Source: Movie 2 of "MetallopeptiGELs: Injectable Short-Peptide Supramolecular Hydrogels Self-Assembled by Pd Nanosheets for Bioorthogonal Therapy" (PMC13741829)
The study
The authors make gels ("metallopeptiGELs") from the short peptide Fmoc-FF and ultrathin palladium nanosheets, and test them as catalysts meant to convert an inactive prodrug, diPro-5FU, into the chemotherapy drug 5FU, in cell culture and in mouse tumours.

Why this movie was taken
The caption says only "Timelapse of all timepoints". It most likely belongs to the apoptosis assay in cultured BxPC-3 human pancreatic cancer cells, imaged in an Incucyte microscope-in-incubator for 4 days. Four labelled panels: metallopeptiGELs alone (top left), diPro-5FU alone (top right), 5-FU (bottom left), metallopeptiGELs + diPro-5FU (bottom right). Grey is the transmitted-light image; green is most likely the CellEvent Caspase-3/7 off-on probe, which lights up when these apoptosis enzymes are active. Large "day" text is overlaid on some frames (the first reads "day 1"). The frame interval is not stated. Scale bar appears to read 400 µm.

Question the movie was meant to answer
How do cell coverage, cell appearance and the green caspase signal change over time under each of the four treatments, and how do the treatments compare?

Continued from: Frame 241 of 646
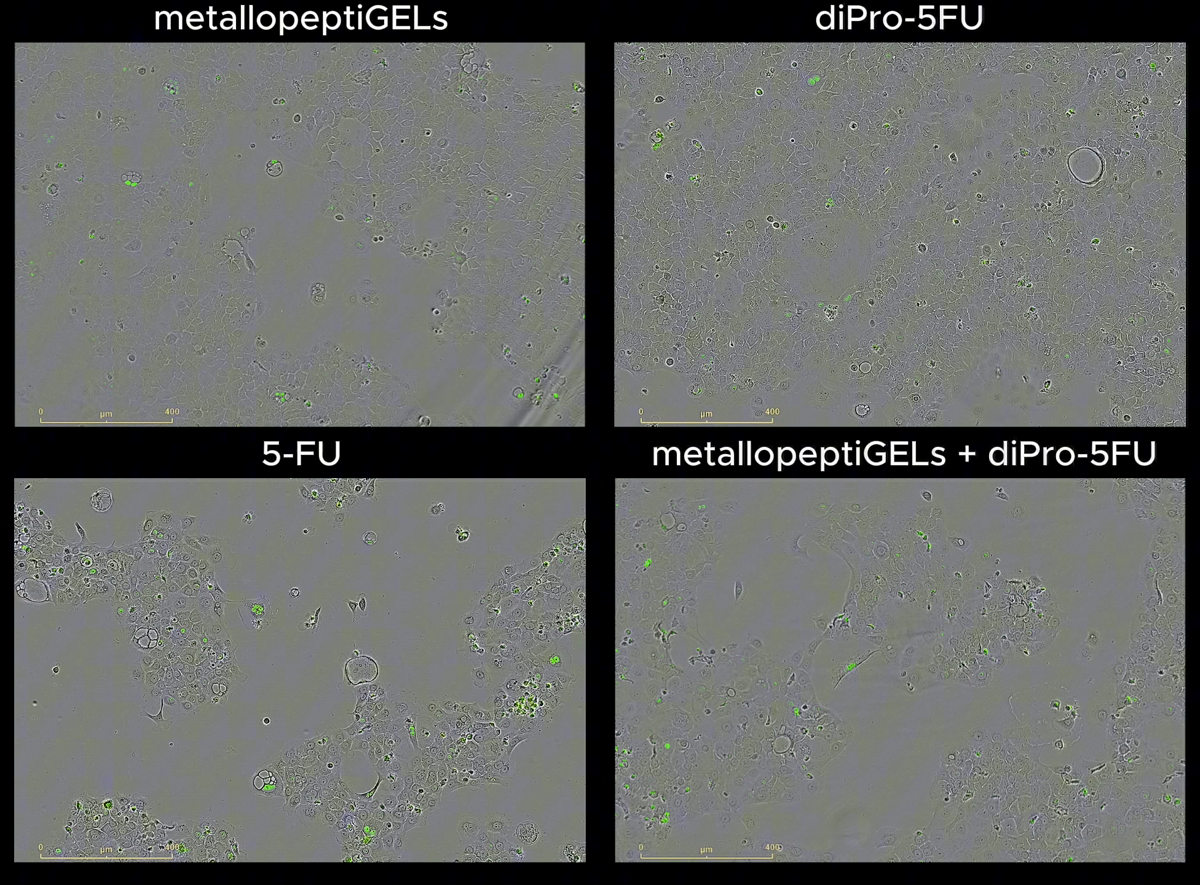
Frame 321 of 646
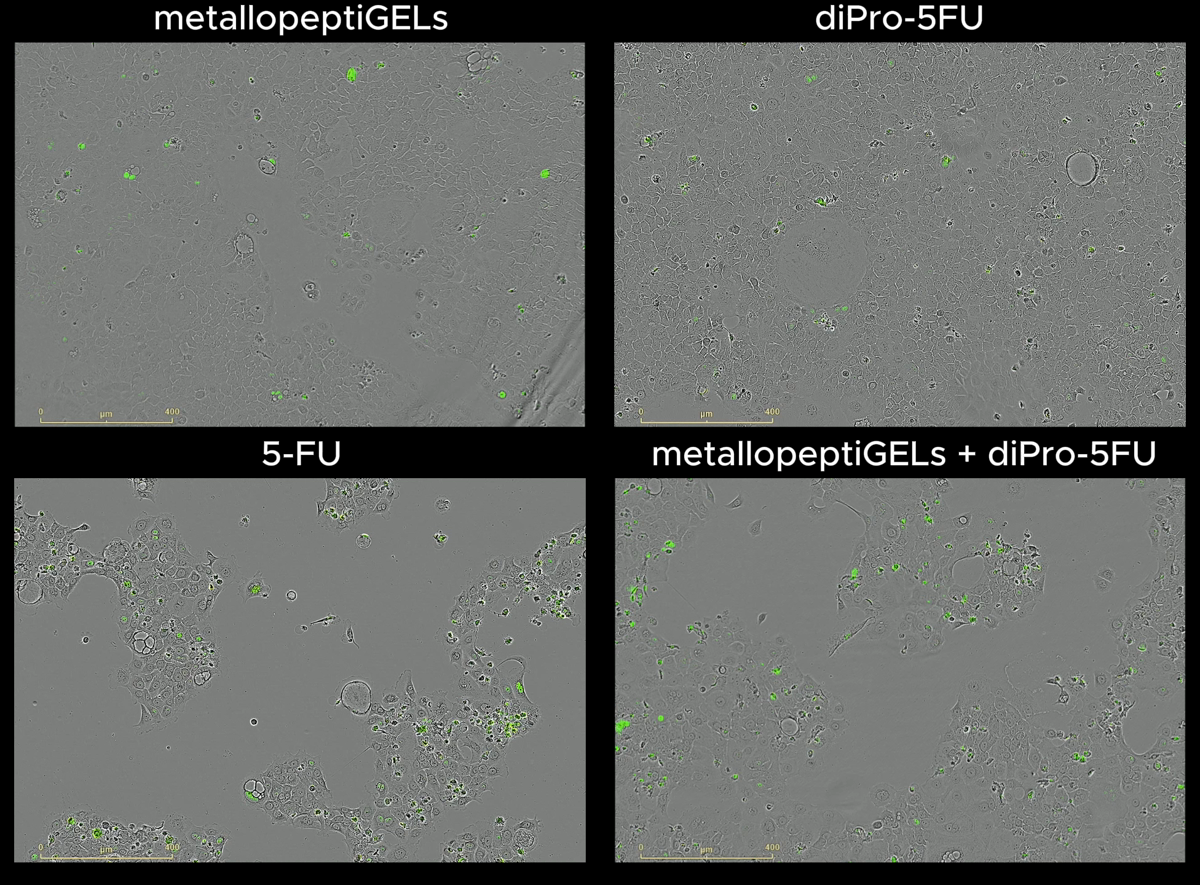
The combination well now shows the first rise in apoptosis that neither component produces alone. Over two recorded steps its caspase-positive spots climb from about 60 to 110, mainly along the left side and in the upper sheet, while counts in gel-only and prodrug stay near 20 to 35. The upper sheet pulls away from the lower-left tissue and a hole opens inside it near the cavity. The stretched cell stays attached with its signal still on.

The gel-only well makes the sharpest contrast: its two sheets are advancing into the bare gap between them, so cells with gel alone keep closing space while cells with gel plus prodrug lose it. The prodrug sheet closes its last gaps. This pattern fits palladium releasing 5FU, probably followed by failed DNA synthesis, although one field per well measures no drug.

In the 5FU well, the tissue is breaking up. The round gap breaks through to the free edge and becomes a wide notch, the right-hand sheet thins and fills with rounded, caspase-active cells, and the sheet pulls back from beneath the cavity-bearing island. Survivors probably still pull on their junctions, so dying neighbours leave tears.

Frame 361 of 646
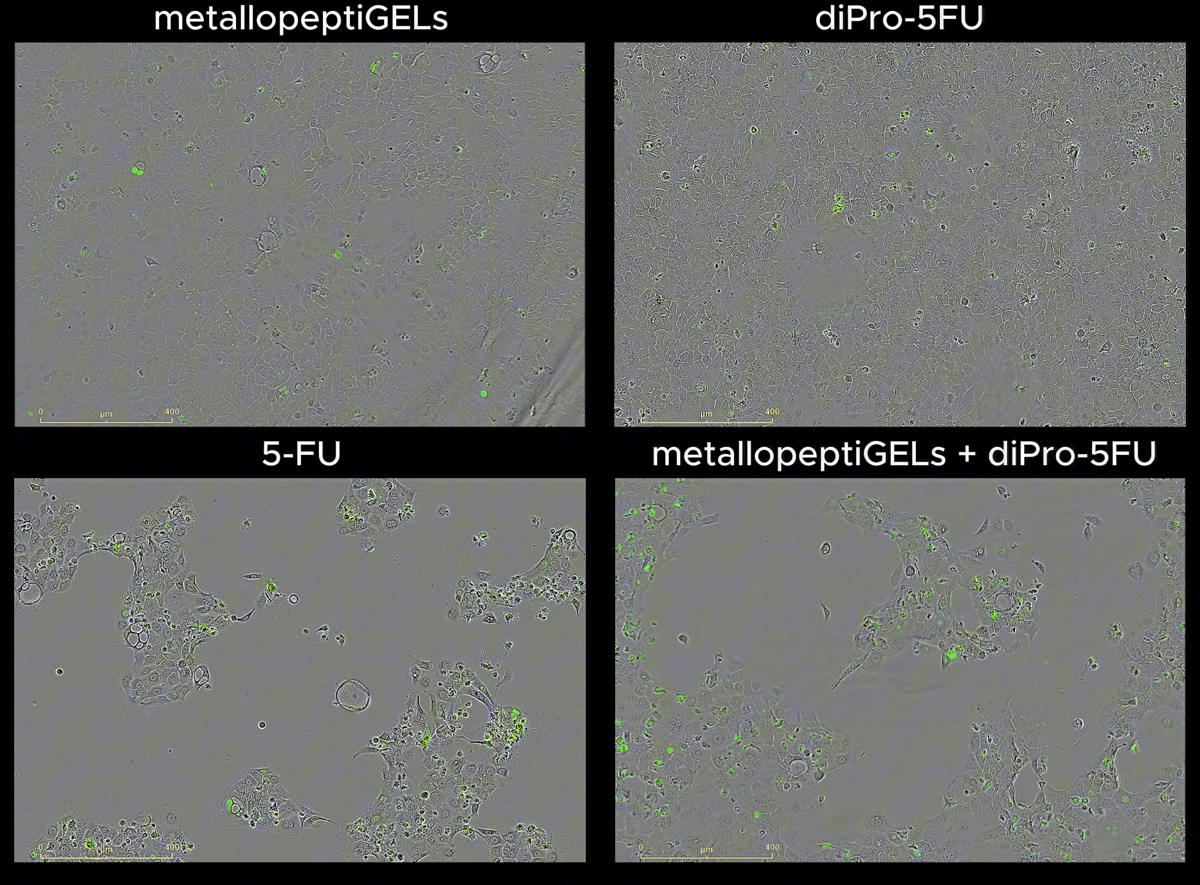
The 5FU-treated tissue is now fragmenting into separate islands, and the combination well is moving the same way. In the 5FU well, the right-hand sheet loses its link to the colony above it and to the island on its left, and the cavity-bearing structure is left isolated in the gap. Survivors draw into compact clumps holding rounded, caspase-active cells, so contraction of the remaining junctions probably widens gaps that death and shedding opened.

In the combination well, caspase-positive spots rise again, from about 110 to nearly 190, gathering in the upper sheet and along the left margin. The upper sheet thins, its internal opening narrows, and the lower-right cells stretch into strands around new spaces. Both death and loss of cover therefore progress, as expected if palladium is releasing 5FU.

The gel-only epithelium does the opposite: its central gap shrinks to a narrow channel in the first step and is sealed by the second, so both controls are now closed. In the prodrug sheet the large cavity shrinks by about a third, then collapses into a small caspase-active remnant while the sheet stays closed, probably a fluid-filled dome leaking as cells at its rim die. A tint makes faint caspase signal harder to compare.

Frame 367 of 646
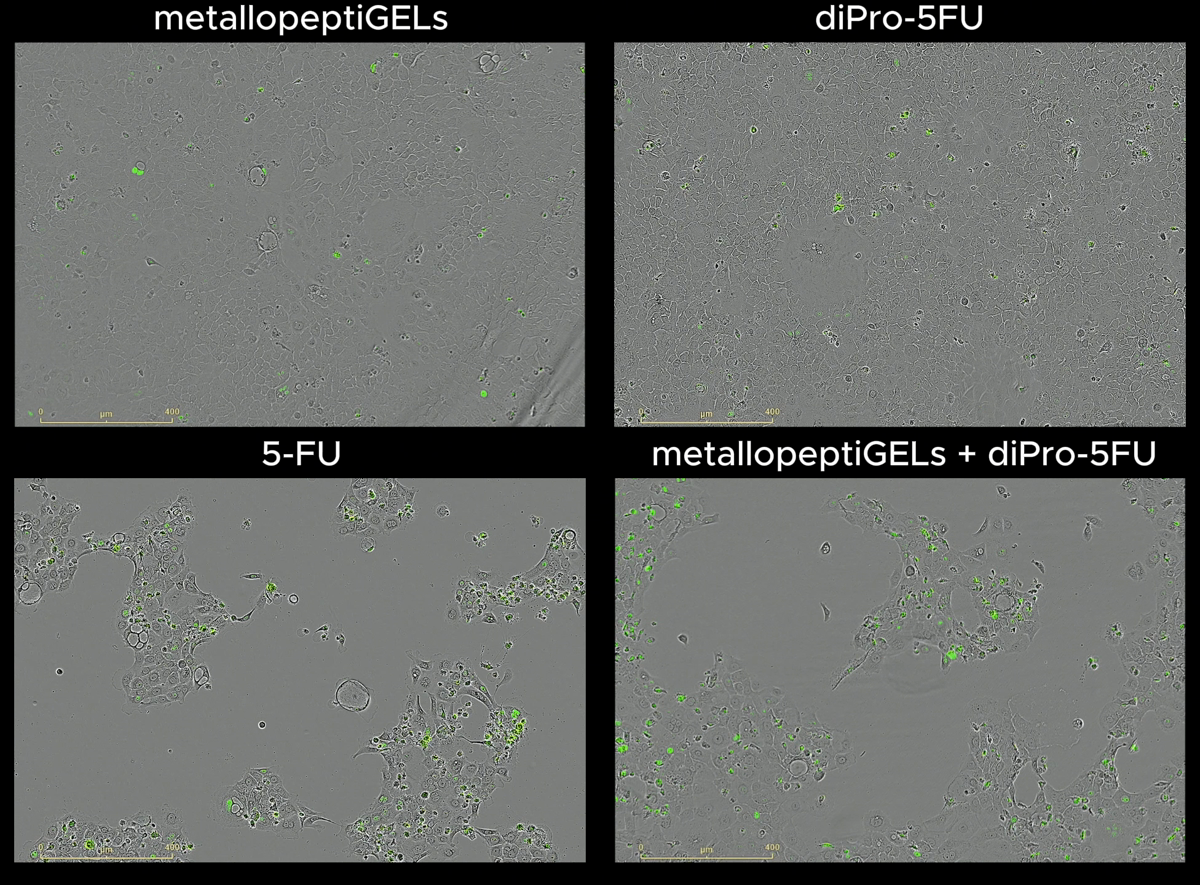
The cells have not visibly changed: colony outlines, cavities, stray cells and caspase-positive spots match in all four wells, so this is another held time point and says nothing about the pace of death.

The tint has lifted, so caspase signal can be compared more fairly, and the earlier contrast holds. Apoptotic cells are numerous in the combination well, clustered in the 5FU fragments and sparse in both confluent controls.

Many caspase-active cells in the combination well still sit within attached sheet, whereas the 5FU fragments are crowded with rounded cells, only some of them bright. The 5FU cells may be further along, since late corpses can lose signal or detach.

Surviving cells in the lower-left combination sheet also look broader, with larger visible nuclei, than the tight prodrug cobblestone. Thymidylate synthase block can cause this by letting cells grow without dividing, though spreading into free space would also flatten them.

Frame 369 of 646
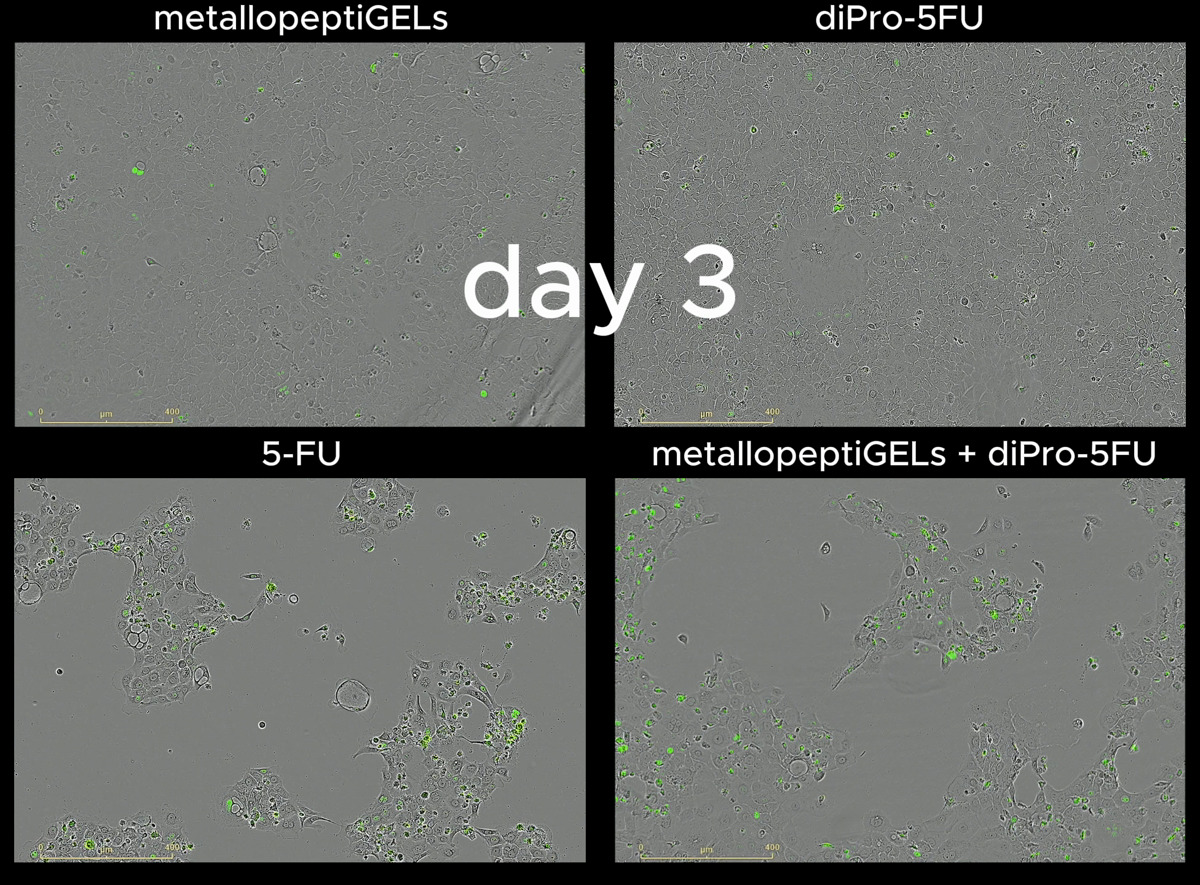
The cells have not visibly changed: sheets, fragments, cavities and caspase-positive spots match in all four wells as a "day 3" label appears over another held time point. The label does date the response. Tissue breakup under 5FU and the rise in caspase-positive cells in the combination well both developed between the day 2 and day 3 labels, roughly one day.

That delay fits a drug that acts through DNA synthesis. BxPC-3 cells probably need to enter S phase with thymidylate synthase blocked, accumulate damage and then activate executioner caspases. Because the combination well followed 5FU so closely, palladium probably released enough drug well before death became visible, perhaps within the first day. With other palladium particles, dipropargyl-5FU gave about 26% 5FU in 24 hours, and BxPC-3 cells are notably sensitive to 5FU [PMC4114543], so partial release could suffice. The order of death cannot give a release rate here, since doses may differ.

Over the same day the prodrug sheet closed its last gaps and the gel-only cells sealed their wide central gap. Neither component alone has stopped the epithelium from closing, whereas the combination well, which began with at least as much visible cover as gel-only, opened up.

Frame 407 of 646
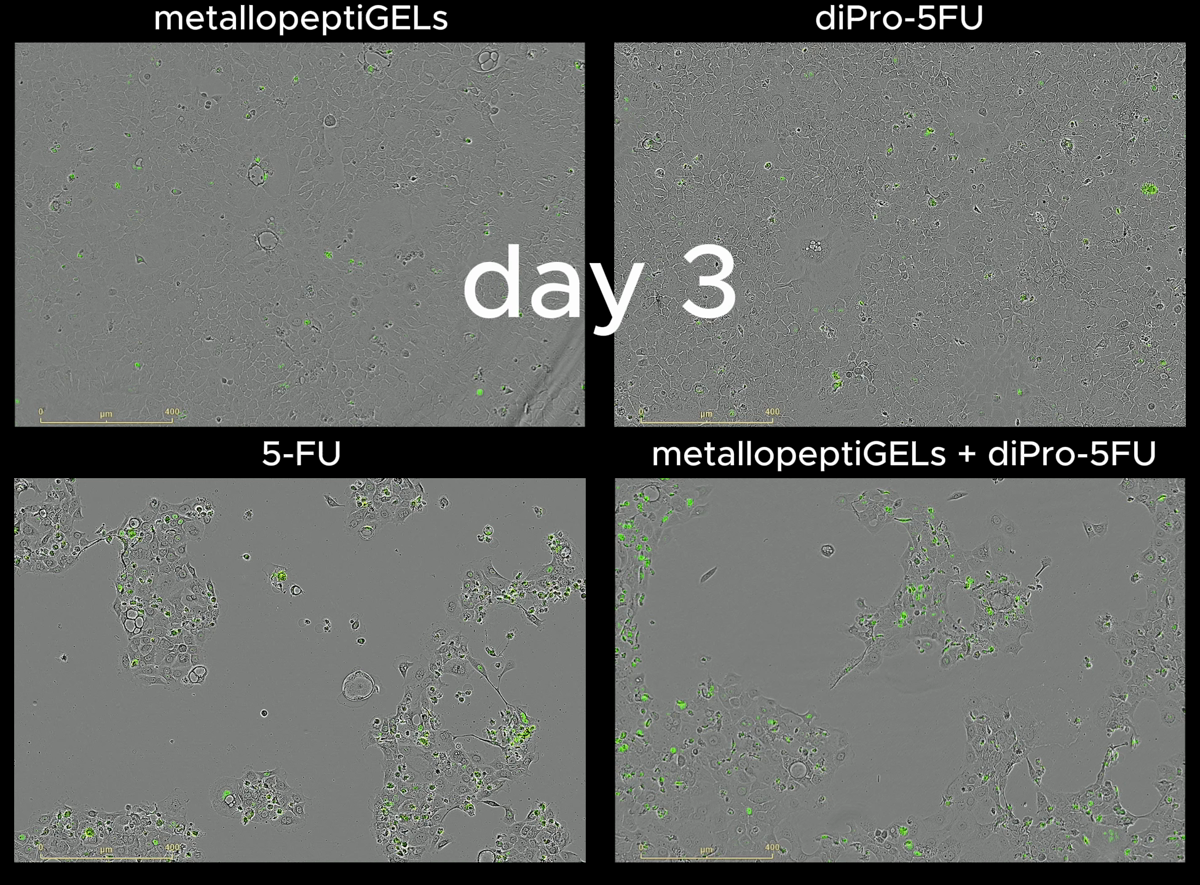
The combination tissue keeps losing cover as apoptosis continues within cells that are still attached. Over a single recorded step, the upper sheet's arm thins and the lower-right strands become sparser. Caspase-active cells crowd the left margin, where several lie stretched along the free edge. The stretched cell at the gap's edge, caspase-positive since soon after the day 2 label, still spans its corner about 20 hours later with only weak signal. Executioner caspases can therefore be active long before these cells round up, which supports my guess that this well is at an earlier stage than 5FU. The lone spindle cell turns and shifts, so some cells can still move.

In the 5FU well, the upper-left colony loses its trailing arm and draws into a compact block, leaving a caspase-active cluster stranded in the gap. The arm probably tore where dying cells broke the chain, then survivors contracted.

Both controls stay closed. Bright clusters vanish in one place and appear in another, notably in the prodrug sheet, so background death and clearance continue without opening holes.

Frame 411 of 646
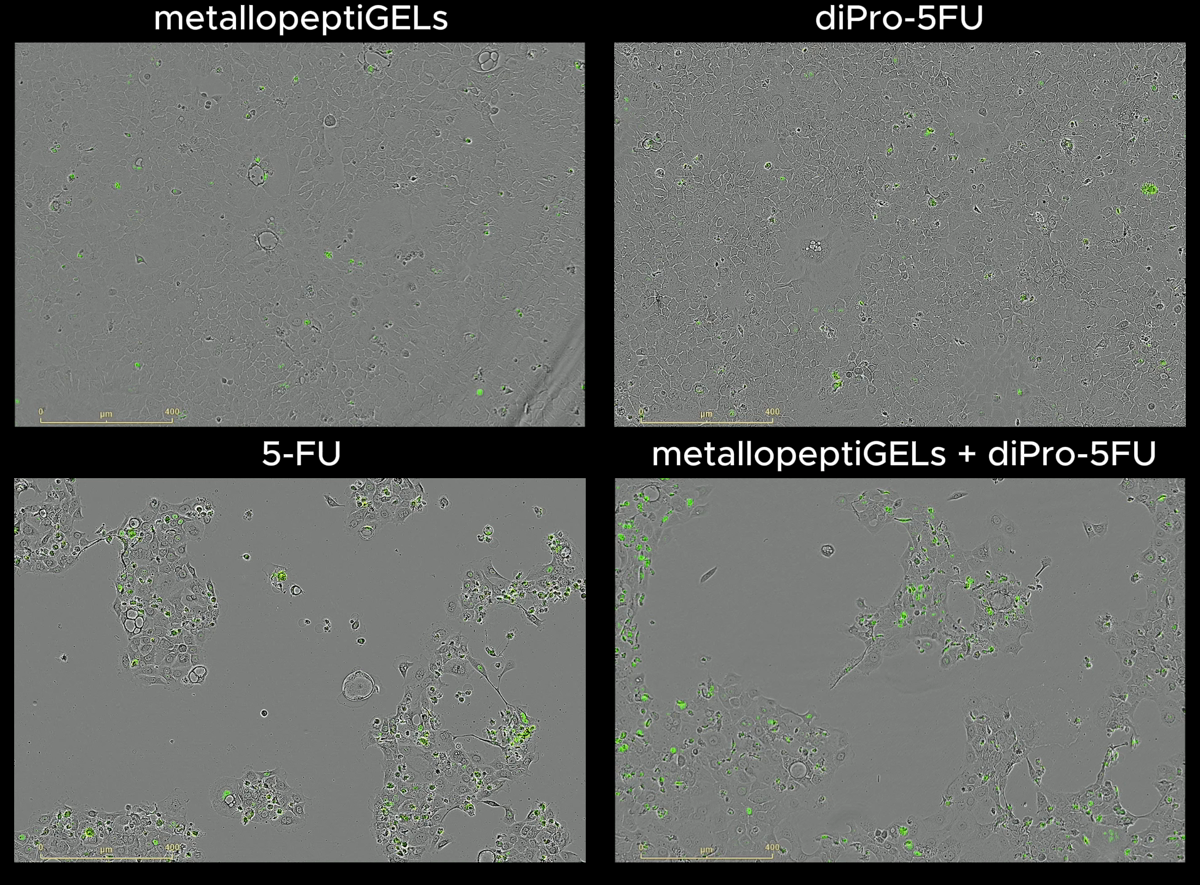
The cells have not visibly changed: fragments, strands, cavities and caspase-positive spots match in all four wells, so this is still the held day 3 time point and gives no information on the rate of death.

With the day label gone, control tissue that it covered can be read, and it supports the earlier contrast. The prodrug epithelium there is a continuous, tightly packed cobblestone with only a few small dark or caspase-active bodies, as expected if the masked drug stays inactive without palladium. A smooth, flat patch around a cluster of vesicles interrupts the cobblestone nearby. It lies where the vacuolated cluster emptied before day 2, so the same few very spread cells, or cells lifted over fluid, are probably refilling their vesicles; it is not an obvious hole.

Gel-only cells also remain joined up to the presumed gel folds, with scattered apoptotic cells or corpses. If those folds are gel, any toxicity from direct contact is too weak to open this sheet by day 3.

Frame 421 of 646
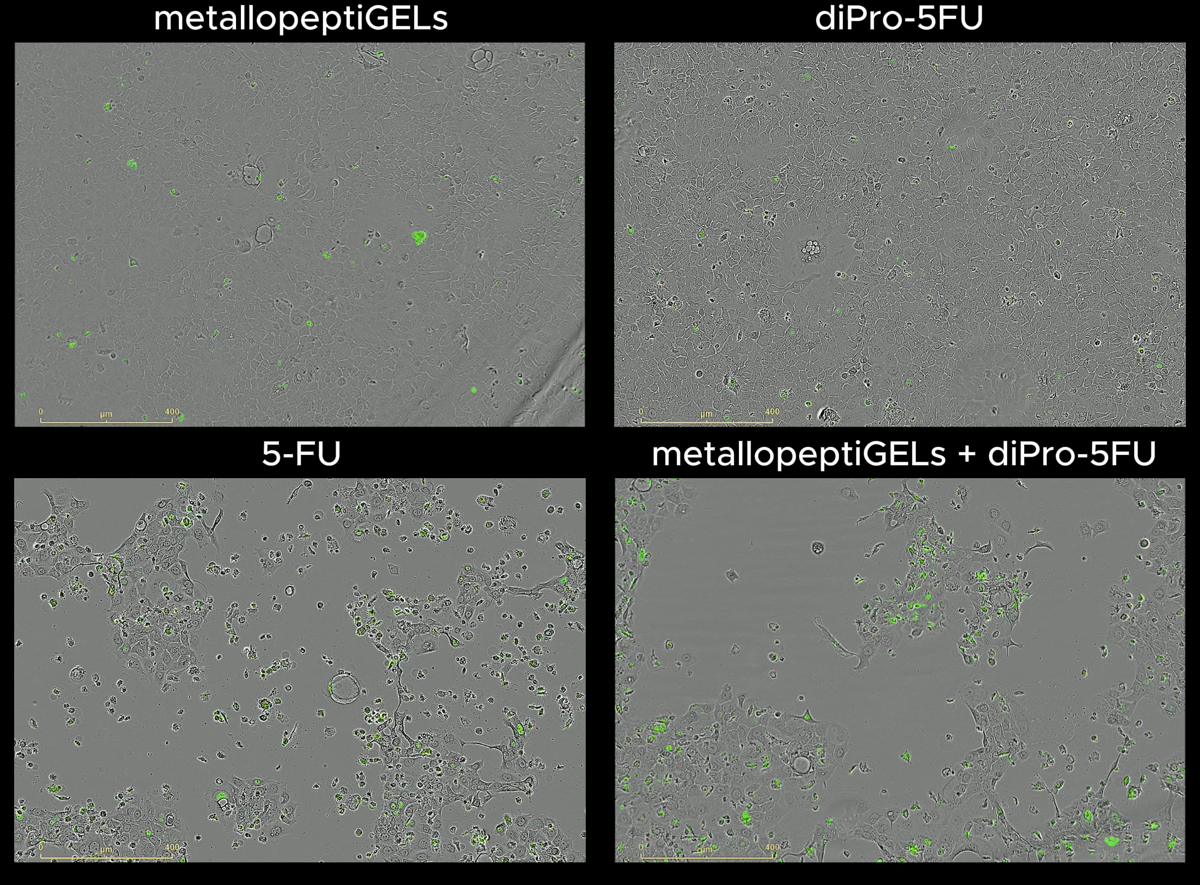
The 5FU-treated tissue now passes from fragmenting to wholesale shedding. In one step, rounded, shrunken cells and debris litter gaps that were nearly bare, while remaining attached cells stretch into thin cords between shrinking islands. Dying cells probably lost adhesion, but so many loose bodies appearing at once suggests that corpses also drifted in, perhaps when the plate was moved: in the same step the presumed gel folds beside the gel-only cells shift and a shadow crosses a corner of the combination well. Many bodies are only weakly caspase-positive or dark, supporting my guess that late corpses lose signal. The cavity-bearing structure persists, now with caspase-active cells along its rim.

In the combination well, the left margin thins and its caspase signal falls by about half, probably because dying cells left. The upper sheet's signal holds, but its internal opening breaks through and splits it into a band and a cluster around the cavity. The stretched cell finally swings free of its anchor. Loose bodies scatter among the torn lower-right strands, while the central gap gains only a few.

Both controls stay closed. A bright cluster appears in gel-only while another vanishes from prodrug. Prodrug vesicles swell in place, consistent with fluid accumulation.

